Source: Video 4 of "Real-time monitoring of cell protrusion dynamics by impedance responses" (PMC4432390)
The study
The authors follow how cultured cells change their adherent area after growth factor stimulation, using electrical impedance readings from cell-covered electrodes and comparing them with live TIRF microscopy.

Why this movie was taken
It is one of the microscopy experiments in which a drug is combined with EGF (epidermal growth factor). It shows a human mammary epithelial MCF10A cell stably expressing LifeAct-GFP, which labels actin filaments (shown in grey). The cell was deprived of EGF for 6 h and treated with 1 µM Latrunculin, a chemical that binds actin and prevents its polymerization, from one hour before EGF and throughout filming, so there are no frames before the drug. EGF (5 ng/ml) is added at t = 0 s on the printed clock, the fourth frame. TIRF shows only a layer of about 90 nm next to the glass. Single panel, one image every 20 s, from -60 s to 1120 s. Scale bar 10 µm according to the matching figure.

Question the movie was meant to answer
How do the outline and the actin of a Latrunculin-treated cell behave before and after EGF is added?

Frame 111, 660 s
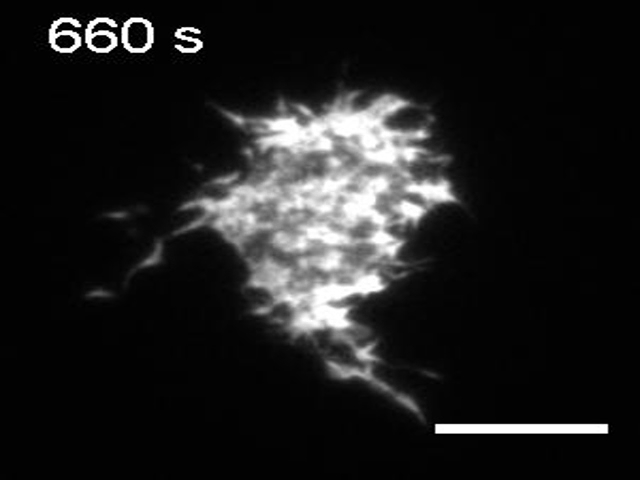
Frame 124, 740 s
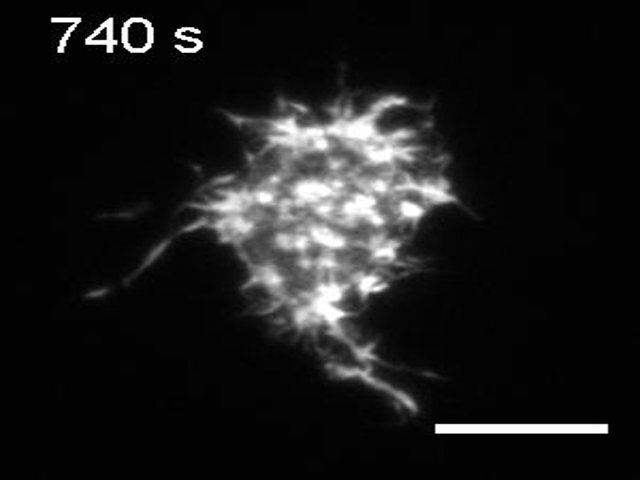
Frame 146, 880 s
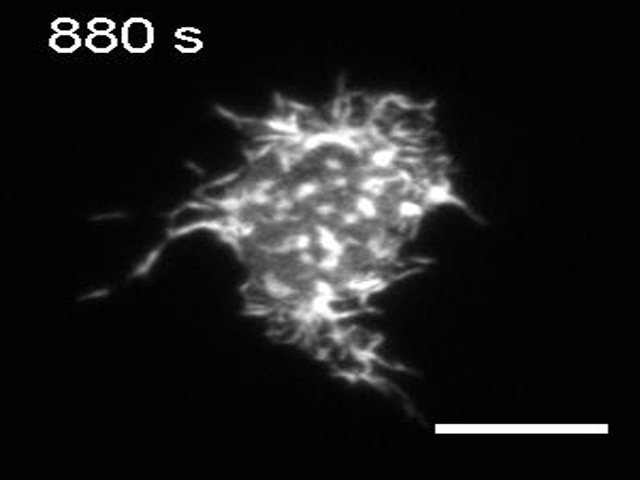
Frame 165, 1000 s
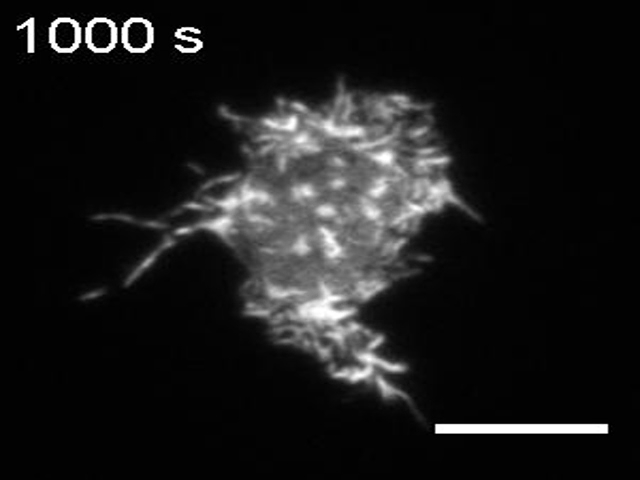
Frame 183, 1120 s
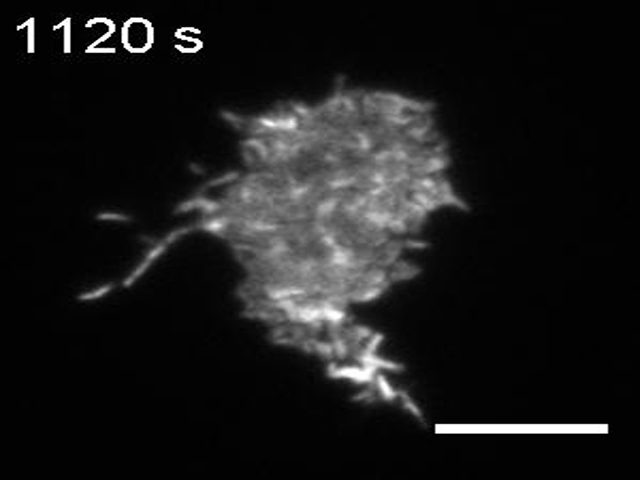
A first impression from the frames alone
A linked actin web breaks into discrete, long-lived, podosome- or aster-like foci under Latrunculin. Seen: from about 700 s the connected LifeAct streaks separate into rounded foci of roughly 1-2 µm. By 740-840 s these stand apart over a dim, smooth cortex. Some can be followed for minutes, and by 1000 s they have shrunk and faded. The foci form while the footprint is near its minimum and vanish as the frayed margin refills. Known: podosome cores and cortical actin asters are Arp2/3-dependent dots of similar size, and weakened actomyosin gels can coarsen into clumps. Inference: with scarce monomer, a few nucleation sites may win over a continuous cortex, or myosin may collapse the web until each clump is isolated. The reversal is the unusual part, because simple drug-driven aggregation should not dissolve again while the drug is present.

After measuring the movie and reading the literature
Actin under Latrunculin thins to clumps, then fades
In one drug-treated breast cell, already patchy actin against the glass becomes more contrasted, with about 12-22 bright micron-sized clumps standing out for several minutes, and the clumps then largely fade as the cell spreads back to its starting size.

What cannot be tested comes first. This is one cell in one movie. There is no Latrunculin cell without EGF, no membrane marker, no FRAP and no molecular marker, so the cause, any link to EGF and the turnover of the spots are all open.

The reader saw something real but described its origin too sharply. In this MCF10A cell, bright spots stand out over a dimmer ventral cortex at 740-960 s and then weaken. Fine-scale contrast in a fixed central disc rises from about 0.14 at 600 s to 0.21 and drops to 0.13 by the end. At 820 s I count 15 blobs or 22 peaks, about 0.6-1.7 µm wide.

They are not new objects at 700 s. The same pattern is partly present at 500-580 s (correlation 0.47-0.56 with 820 s, against about 0.14 before EGF), and coarse patches are visible from about 200 s. Several measurements go against a break-up: at 400-500 s there are already 12-16 blobs of similar size and mostly similar shape, 16 before EGF, and a gain-insensitive threshold finds similar piece counts before and after. The pattern is equally persistent through most of the film. The merged look near 600 s coincides with up to 19% saturation. What survives when every frame is clipped at its own 80th percentile is a smaller rise in contrast, 0.141 to 0.171, then a fall.

The footprint shrinks from 176 to 157 µm² by 700-720 s and regains 183 µm² by 1120 s, so the spots are clearest during recovery. Fading is incomplete: 13 blobs still pass threshold at 1120 s. Spots weaken over a nearly constant background while the lower process brightens, so bleaching alone does not explain it.

None of the five other movies shows this sequence, but none has Latrunculin. Small central puncta occur in the HGF movie before stimulation and late under blebbistatin, so ventral dots as such need no drug.

The paper does not describe the spots, and Fig. 5E skips the interval. Latrunculin-induced actin clusters are known: in LifeAct HeLa cells they appear 600-750 s after 200 nM Latrunculin A and grow, but not in NRK cells; in T cells, rings collapse to clusters. The original Luo report could not be opened.

My reading is the known cluster response in a thinning cortex (about 55%). Contact-height change in TIRF is the main rival (25%) and cannot be excluded. Podosomes have no specific support. Only the late timing and the fading during drug exposure are unusual, in one cell.

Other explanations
1. Contact-height change (ventral membrane lifts between close-contact spots in a 90 nm TIRF field, then reseats): ~25%. For: dimming coincides with footprint shrinkage; signal depends steeply on height. Against, weakly: inter-focus level does not return after respreading (150 at 600 s, ~100 at 1080 s), but bleaching or real actin loss could hide a return. No membrane marker, so untested.
2. Podosome-like or Arp2/3-driven foci induced by EGF: ~10%. For: size and spacing; EGF-induced ventral rosettes in breast cancer cells (abstract only). Against: no ring seen and no marker, irregular and elongated shapes, emergence from older patches, nothing similar in the EGF-only movie.
3. Display or optical artefact (saturation relief, bleaching, focus) as the whole cause: ~7%. It exaggerates the separation and accounts for much of the blob-count change, but the clipped contrast still rises and falls.
4. Few nucleation sites winning scarce monomer: ~3%. No focus is shown to gain intensity; saturation limits this test.

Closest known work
Nearest, opened: PMC5708734 (Shirai 2017, relevant passages): 200 nM Latrunculin A in LifeAct HeLa cells; large actin clusters start appearing 600-750 s after the drug, then grow and become fewer; not in NRK cells. Same: drug, probe, clusters out of the cortex. Different: cell type, dose, time from drug, no EGF, no later fading described in the passages read. What is left as new: only the late timing, the fading during drug exposure and the coincidence with area recovery, in one cell.
It credits Luo et al. 2013 (PMC3787384) for myosin II/filamin A-containing nodes/asters after 200-800 nM Latrunculin A; Luo was unavailable, so I know it only through Shirai and cannot say whether it reports dissolution.
PMC9678364 (eLife 2022, opened): 500 nM-1 µM Latrunculin A collapses actin rings into clusters in Jurkat cells under TIRF, with simulations. Different: ring collapse, T cells, no reversal in the parts read.
PMC5316839 (Nat Commun 2017, passages opened): Arp2/3-driven, myosin-independent vortices, stars and asters (<3 µm) in adhering HeLa cells; Latrunculin B used there for mechanics.
PMC4370635 (abstract only, not opened): EGF-induced ventral actin rosettes in MDA-MB-231; no Latrunculin in the abstract.

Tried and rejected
Break-up of a continuous web at 700 s: not supported; patches precede it and blob counts at 400-500 s match. Stage jump as direct cause: corrected, and precedes the peak by over 200 s; as an indirect trigger it stays open. Defocus: sharpness steady. Saturation as full cause: clipped contrast still changes. Bleaching as sole cause of fading: lower process brightens. Single-focus lifetimes and special persistence: dropped. Absolute contrast across movies: uninformative, stress fibres in the Cetuximab movie reach 0.195.

